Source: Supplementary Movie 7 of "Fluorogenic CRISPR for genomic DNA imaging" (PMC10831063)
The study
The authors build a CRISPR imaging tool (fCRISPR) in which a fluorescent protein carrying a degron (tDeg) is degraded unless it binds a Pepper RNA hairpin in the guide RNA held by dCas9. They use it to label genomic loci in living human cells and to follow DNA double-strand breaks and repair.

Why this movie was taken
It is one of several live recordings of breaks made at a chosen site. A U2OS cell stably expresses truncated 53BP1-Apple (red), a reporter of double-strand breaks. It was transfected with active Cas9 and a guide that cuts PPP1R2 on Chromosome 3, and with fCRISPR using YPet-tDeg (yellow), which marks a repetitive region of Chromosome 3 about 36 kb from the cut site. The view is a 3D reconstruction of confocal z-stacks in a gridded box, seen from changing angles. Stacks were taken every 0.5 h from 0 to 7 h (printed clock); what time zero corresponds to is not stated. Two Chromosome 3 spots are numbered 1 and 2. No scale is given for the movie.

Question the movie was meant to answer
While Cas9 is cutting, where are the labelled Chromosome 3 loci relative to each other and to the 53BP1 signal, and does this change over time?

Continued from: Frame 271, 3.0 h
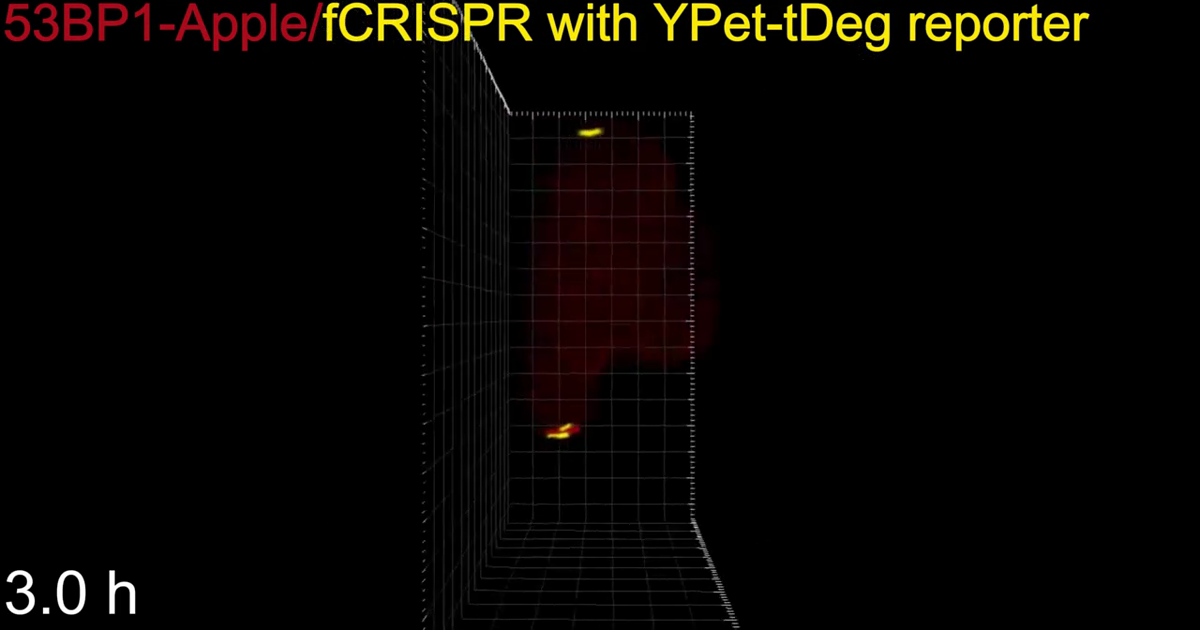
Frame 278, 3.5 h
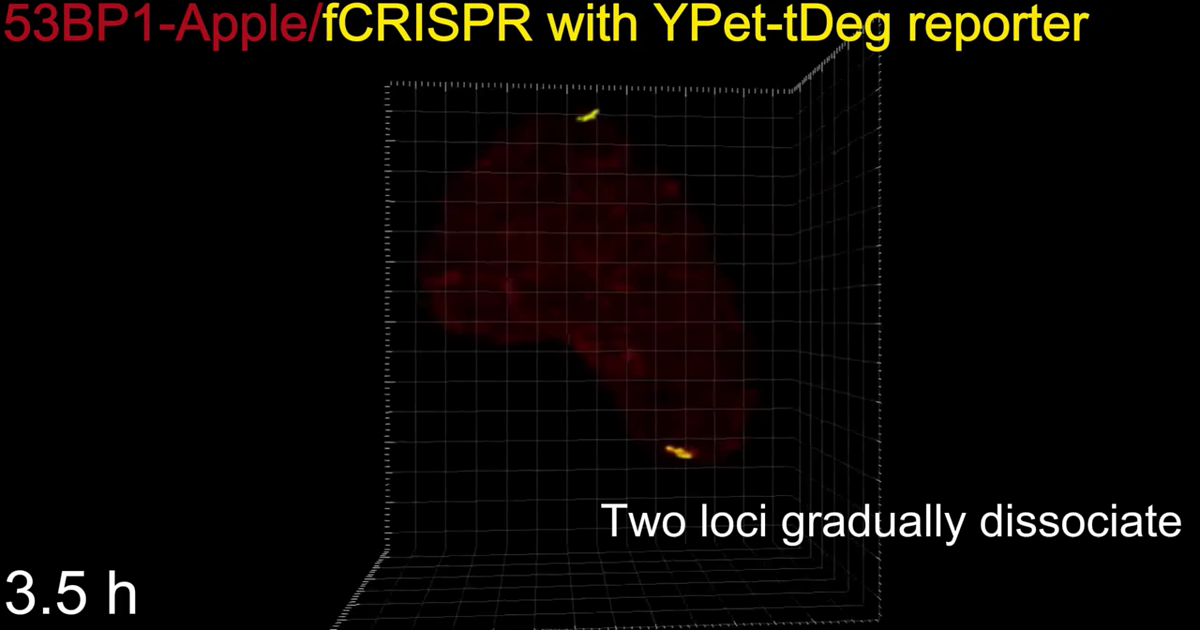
The damage response at the paired Chromosome 3 copies keeps weakening, while the copies reach their closest spacing of the recording so far. 53BP1-Apple outside the YPet marks is down to roughly a quarter of its already reduced 3.0 h level, against an unchanged nuclear background, leaving a thin fringe and a tint within the marks. Loss of 53BP1 would fit repair of one or both PPP1R2 breaks, after which the flanking histone marks are removed and 53BP1 releases. However, the tint has not faded since 3.0 h, so some 53BP1 still overlaps the loci, and the brighter YPet could hide a compact focus from this angle.

The authors' caption says the two loci gradually dissociate, but here the marks touch end to end at the narrow nuclear tip, with centres only about a quarter of the 1.5 h spacing apart. The copies are therefore still coming together as 53BP1 falls, so a large 53BP1 domain is not needed to hold them close.

The lone locus, bent and still without a focus, remains across the nucleus. Weak 53BP1 patches elsewhere carry no YPet-marked locus.

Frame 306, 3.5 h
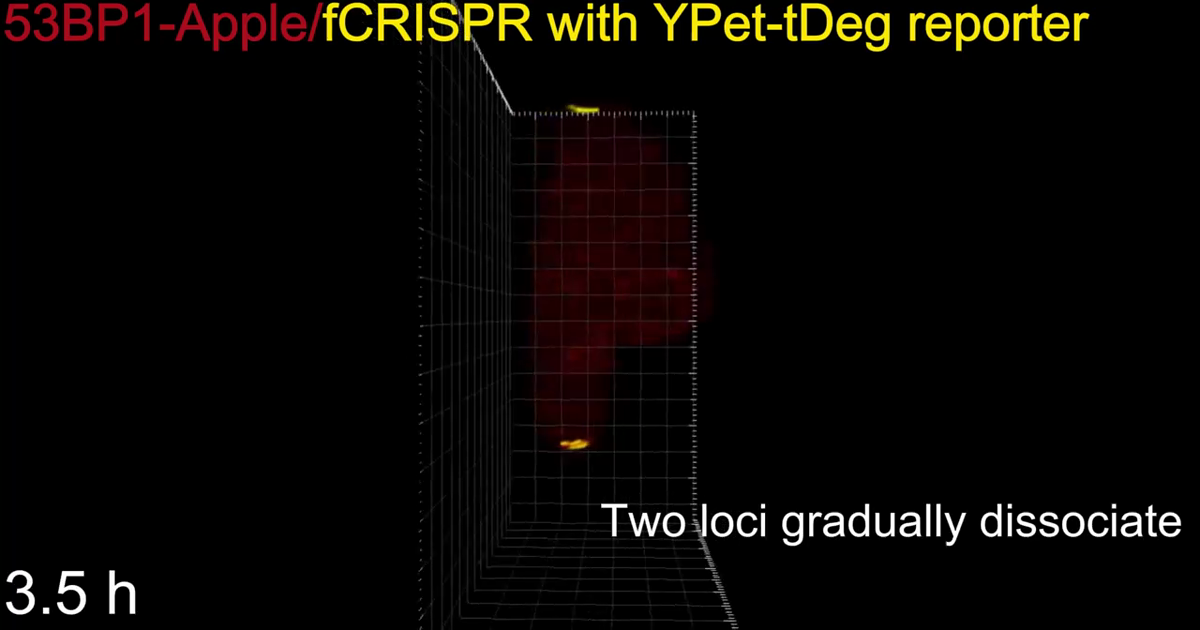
The cell is still at 3.5 h, so repair has not advanced, but turning the nucleus through its edge tests whether the damage response is really shrinking. No large 53BP1-Apple focus emerges from behind the paired Chromosome 3 copies at any angle; only a thin fringe and a tint within the YPet marks remain. This strengthens the reading that the shared domain has contracted since 3.0 h, probably as one or both PPP1R2 breaks are repaired. The response has not ended, though: the lone locus shows YPet without that tint, so some 53BP1 still overlaps the pair, and a compact focus within the marks could look weaker than it is.

The two copies remain in contact and slightly stepped, overlapping in depth at the nuclear tip. The dissociation named in the caption is therefore not yet visible, and 53BP1 seems to be shrinking before the copies part. That order would fit loss of a 53BP1 tether, but does not prove it.

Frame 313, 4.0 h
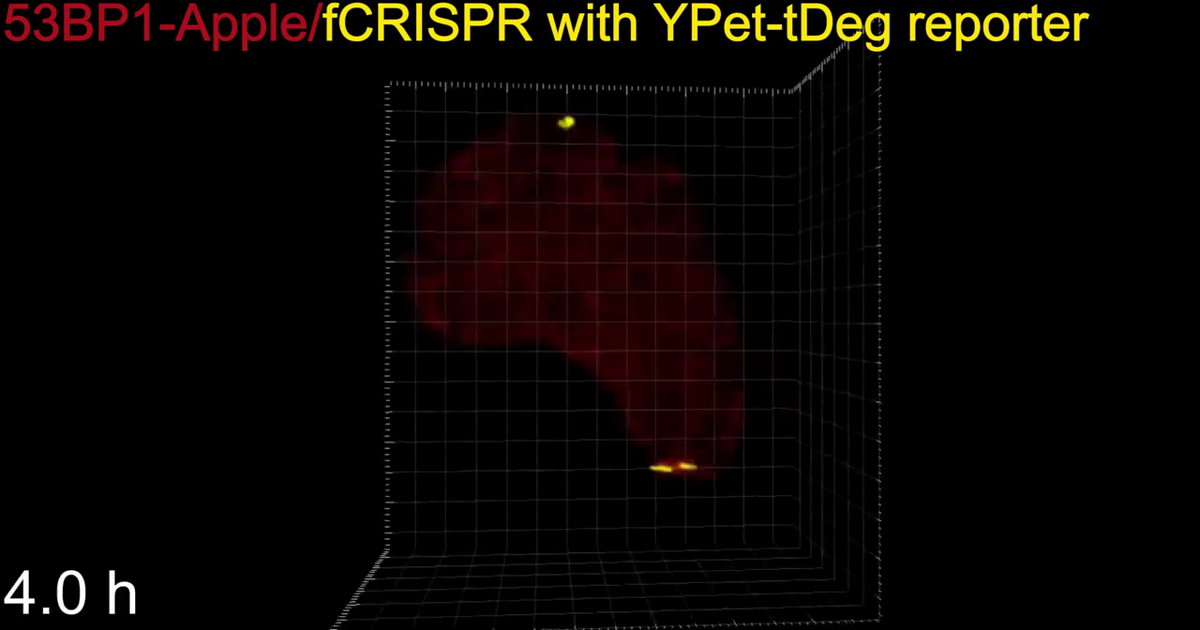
The two damaged Chromosome 3 copies have moved apart again. In matching face-on views their centres now lie at least twice as far apart as at 3.5 h, back to about half the 1.5 h spacing, and a short gap has opened between the inner ends of their YPet marks. This fits the dissociation announced in the caption. The spacing only returns to that of 2.0 to 2.5 h, so half an hour of ordinary chromatin motion, or lengthening of the narrow nuclear tip, could also produce it.

The damage response stays low but has not ended. A little 53BP1-Apple remains in the gap, within the marks and as a faint fringe, more toward one mark's inner end, while the outer end of the other looks almost free of it. This remnant probably sits on chromatin around the PPP1R2 sites, with at least one break still open, recut, or only recently repaired. 53BP1 had already fallen before the copies separated, which would fit loss of a tether, but the copies were also closest while it was low, so the link remains a guess.

The lone locus, now compact, still has no focus, so the response remains confined to the pair.

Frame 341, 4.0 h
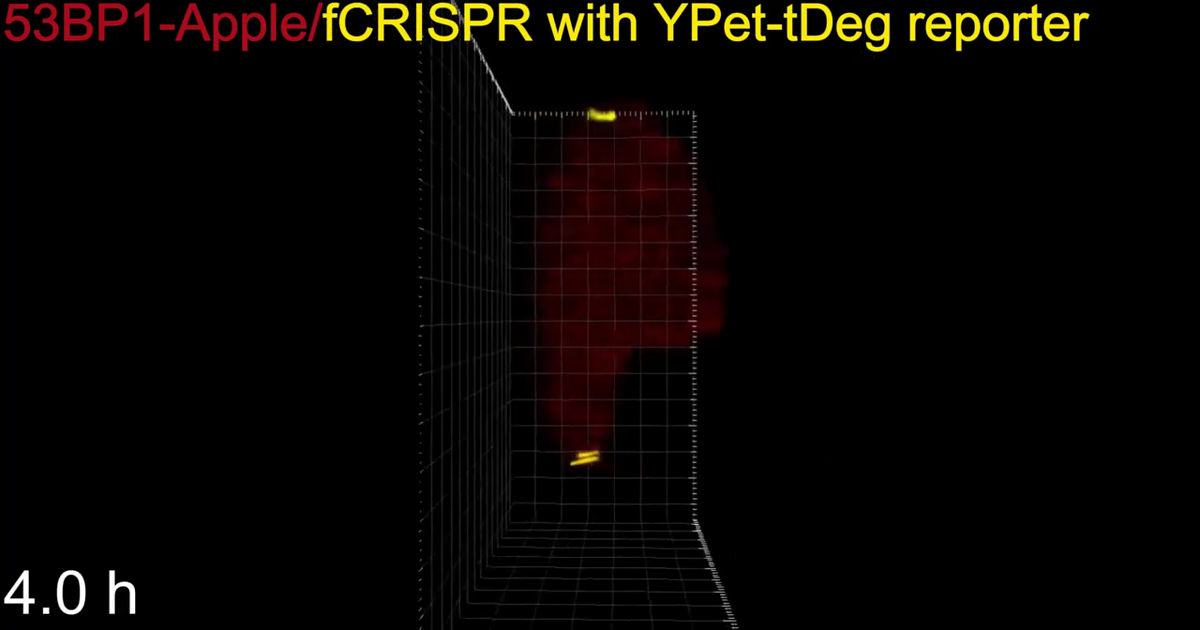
The cell is still at 4.0 h, so repair has not advanced, but the turn through the nuclear edge supports a real, small separation of the two damaged Chromosome 3 copies. Their YPet marks appear edge-on as two parallel bars with a fine space between them, overlapping over much of their depth. The copies therefore lie side by side at the nuclear tip, parted mainly within the plane of the flattened nucleus. They are still close neighbours, so this is at most the start of dissociation, and the oblique view may exaggerate the step between them.

No sizeable 53BP1-Apple focus comes out from behind the marks at any angle; only a trace remains around them. This strengthens the reading that the shared domain has shrunk, probably as breaks are repaired, although bright YPet could hide a small remnant. The lone locus, stretched by axial blur, still has no focus.

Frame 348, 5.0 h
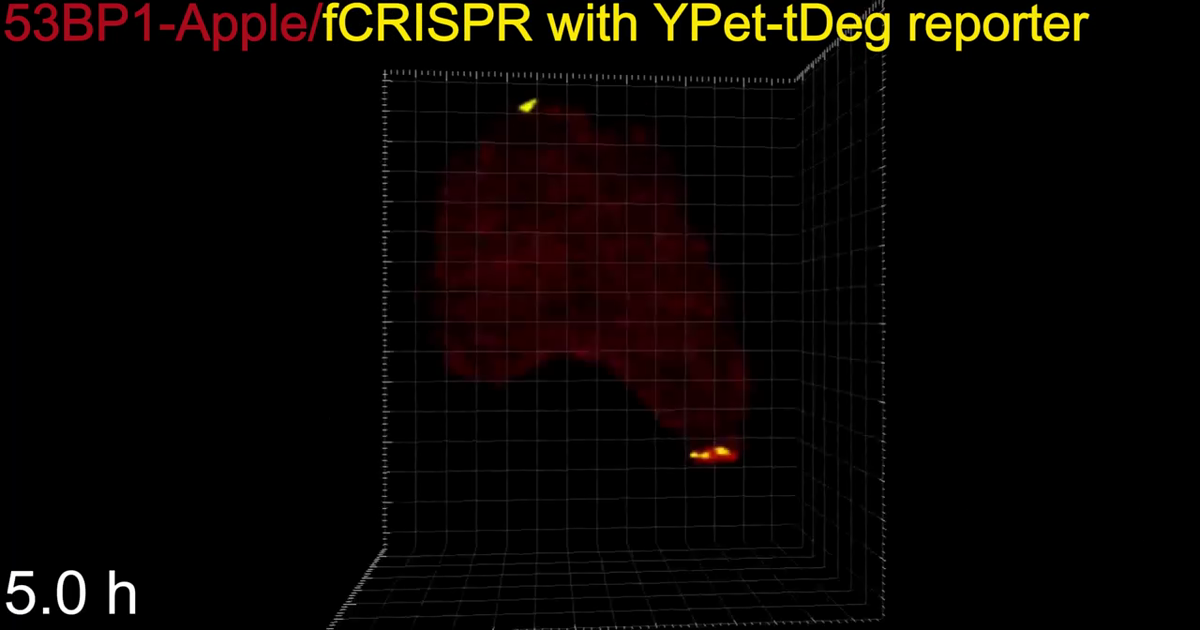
The damage response at the paired Chromosome 3 copies has come back. 53BP1-Apple, only a remnant at 4.0 h, is again about as strong as at 2.0 to 2.5 h, with the nuclear background unchanged, and runs along the nuclear margin beneath the two YPet marks and beyond one of them, with less at the far end of the other. A likely cause is renewed cutting: accurate repair restores the Cas9 target at PPP1R2, so the site can be broken again until an indel destroys it. In the authors' companion recording of another cell, a focus likewise disappears from a Chromosome 3 locus and later returns to it. A break that never closed and re-recruited 53BP1 would look similar. Either way, the loss was at most temporary.

The copies have kept the spacing they had at 4.0 h, neither closing again nor parting further, so the renewed response has not visibly pulled them together. Their marks remain close neighbours at the nuclear tip. One mark now looks two-lobed, perhaps from a stretched repeat array or sister chromatids. The lone locus still has no focus, making a nucleus-wide rise in damage unlikely.

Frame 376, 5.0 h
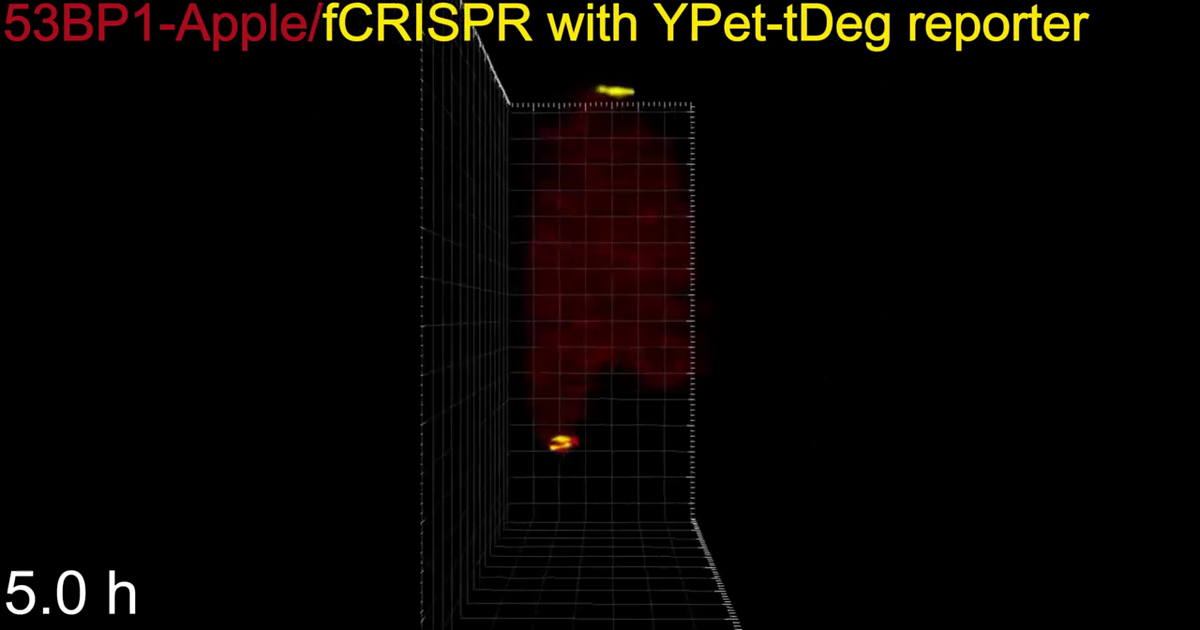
The cell is still at 5.0 h, so repair has not advanced, but turning the nucleus through its edge confirms that the renewed damage response is real. 53BP1-Apple stays strong from every angle, filling the space between the two Chromosome 3 copies and emerging beyond one end of their YPet marks. At 4.0 h the same kind of turn showed only a trace, so a changed viewpoint does not explain the return. Recutting of PPP1R2 on one or both copies remains the likeliest cause.

Edge-on, the marks overlap in depth as two close, parallel bars, slightly stepped along the nuclear long axis. The copies therefore remain side by side at the nuclear tip, and 53BP1 lies between them as well as along the margin, as it did at 3.0 h. A shared domain fits, although axial blur could merge two foci. The two-lobed shape is less evident here, which weakens the case for sister chromatids. The lone locus still lacks a focus.

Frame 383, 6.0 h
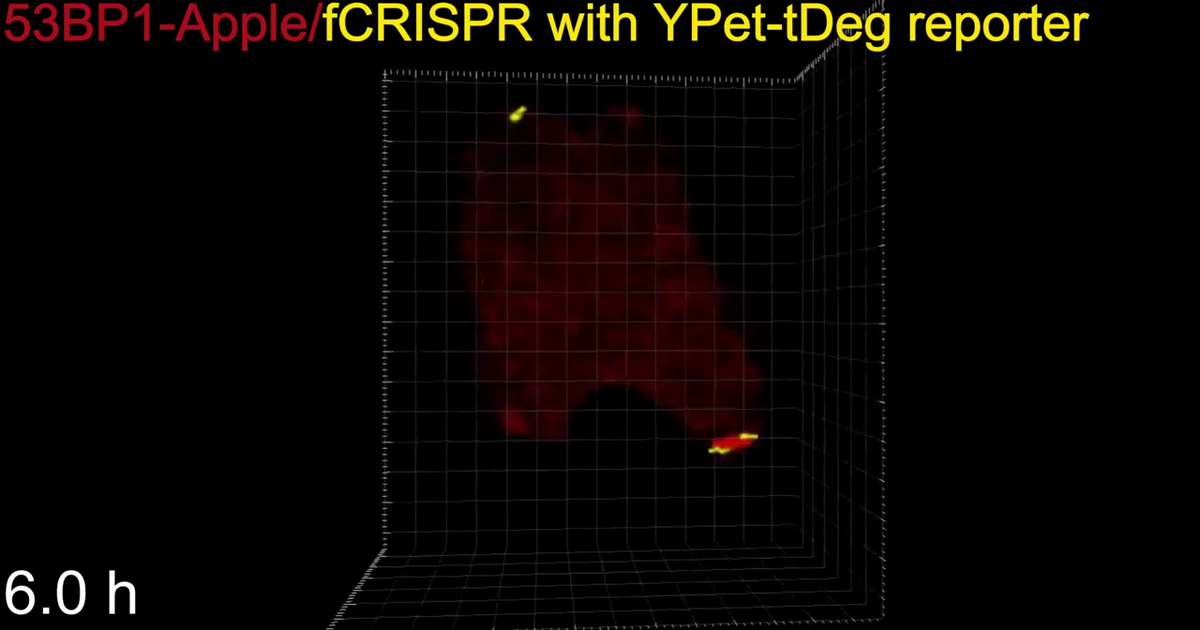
The two damaged Chromosome 3 copies are moving apart while their damage response stays strong. In matching face-on views their centres now lie about one and a half times as far apart as at 5.0 h, and their YPet marks sit at opposite ends and on opposite flanks of one elongated 53BP1-Apple domain at the tip of a nuclear lobe. The clear gap fits the dissociation described in the caption, although the spacing is still below that of 1.5 h.

53BP1 fills that gap, so the earlier guess that losing a 53BP1 link frees the copies is weakened: here they separate with the domain still between them. The breaks are probably still open or being recut, and the shared domain may be stretching or about to split; two adjacent foci could also look continuous.

The marks have lost most of their 53BP1 overlap. The repeats probably lie outside the modified chromatin, with the PPP1R2 sites facing inward; offsets on opposite sides argue against a simple channel shift. The lone locus still has no focus, and a weak 53BP1 patch in the other lobe has no YPet-marked locus.

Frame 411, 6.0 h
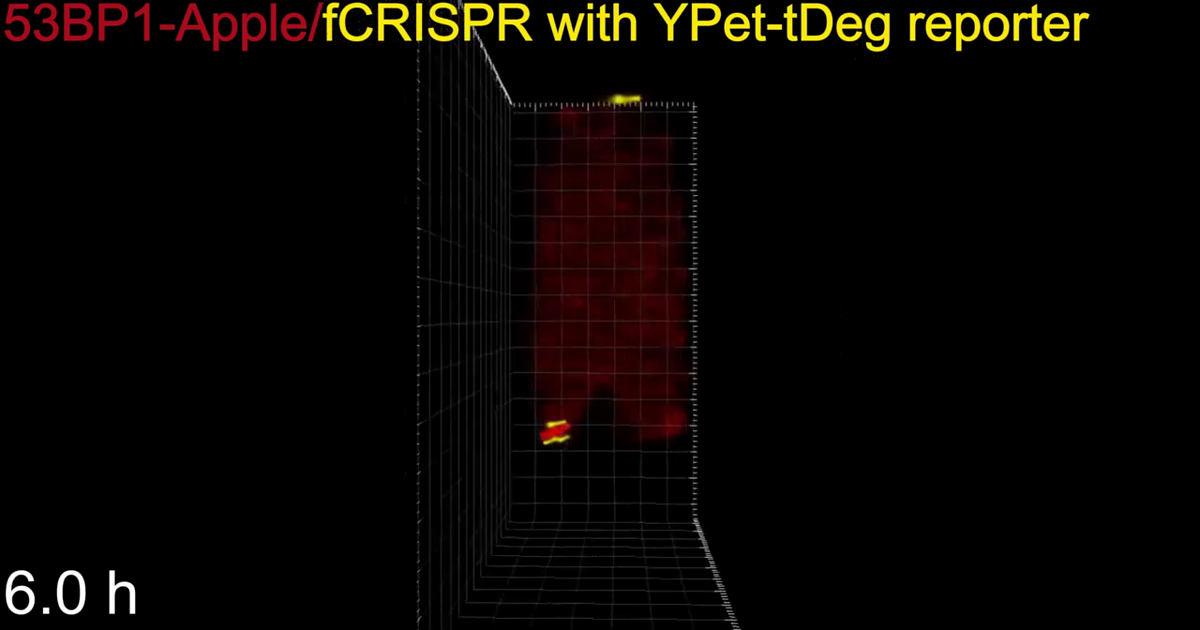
The cell is still at 6.0 h, so repair has not advanced, but turning the nucleus through its edge shows that the two damaged Chromosome 3 copies are really apart. Their YPet marks overlap in depth yet keep a clear gap along the nuclear long axis from every angle, where at 5.0 h they formed close parallel bars. The parting is still modest, because both copies remain at the tip of the same nuclear lobe.

53BP1-Apple fills the gap throughout the turn, as one body sandwiched between the marks. The continuing break response therefore lies mainly between the copies, as expected if the PPP1R2 sites face inward, although axial blur could join two foci. The earlier placing of the marks at opposite ends of the domain depended partly on viewing angle; flanking it on opposite sides is the firmer description.

The lone locus still lacks a focus, and the weak 53BP1 patch in the other lobe has no YPet-marked locus from either face.

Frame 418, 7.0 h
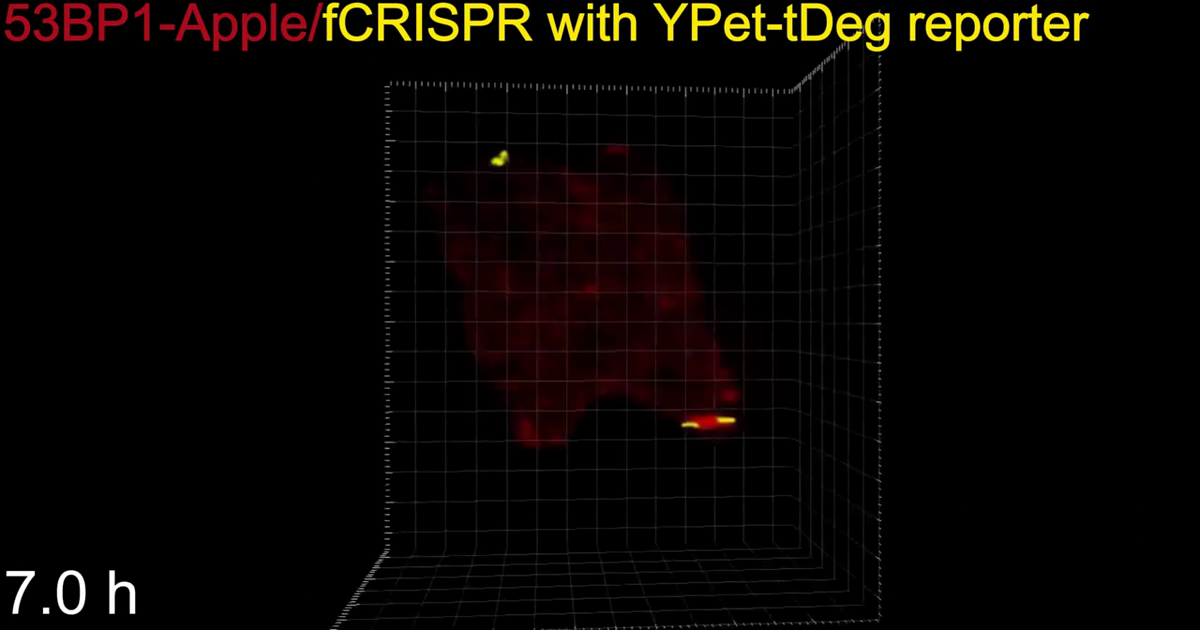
The two damaged Chromosome 3 copies remain apart at 7.0 h, with a strong break response still between them. Their YPet marks now lie almost in line along the margin of the nuclear lobe tip, with a gap nearly as long as one mark. In matching face-on views the centres are only about a tenth farther apart than at 6.0 h, too little to call further separation, but the line joining them has swung round by roughly 20 degrees toward the lobe margin. The pair has therefore turned more than it has parted, perhaps as the lobe itself was reshaped.

53BP1-Apple fills the gap as one spindle-shaped domain, touching the inner ends of both marks and leaving their outer ends nearly free. This again fits PPP1R2 sites facing inward, and a shared or adjoining repair domain stretched between the copies. Repair is therefore unfinished, or Cas9 is still recutting.

A small, weaker 53BP1 patch nearby on the margin has no YPet-marked locus; it could be an unrelated lesion. The lone locus, now two-lobed, still lacks a focus, so its shape alone does not indicate damage.

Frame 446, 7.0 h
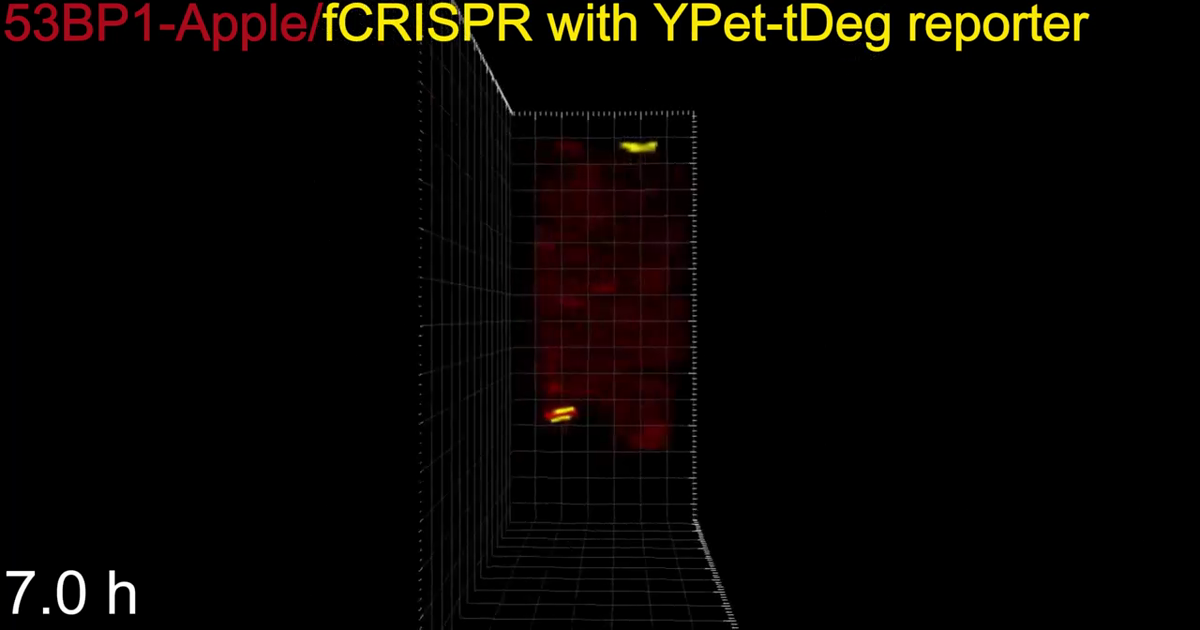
The cell is still at 7.0 h, so repair has not advanced, but the turn through the nuclear edge shows how the two damaged Chromosome 3 copies are separated. Their YPet marks, nearly in line before, slide into two stepped, parallel bars with only a thin gap along the nuclear long axis. The copies therefore lie side by side across the lobe tip. At 6.0 h a clear gap along the long axis held at every angle, so rotation of the pair is supported, while further separation is not; their apparent closeness here is mostly projection.

53BP1-Apple stays between the marks at every angle and now also shows beyond their ends. The spindle shape and nearly free outer ends noted before therefore depended partly on viewing angle. One shared domain or two adjoining foci still fits, with breaks open or being recut. The small neighbouring 53BP1 patch stays distinct, and the lone locus, now drawn out by axial blur, has no focus: its copy shows no detectable break response.

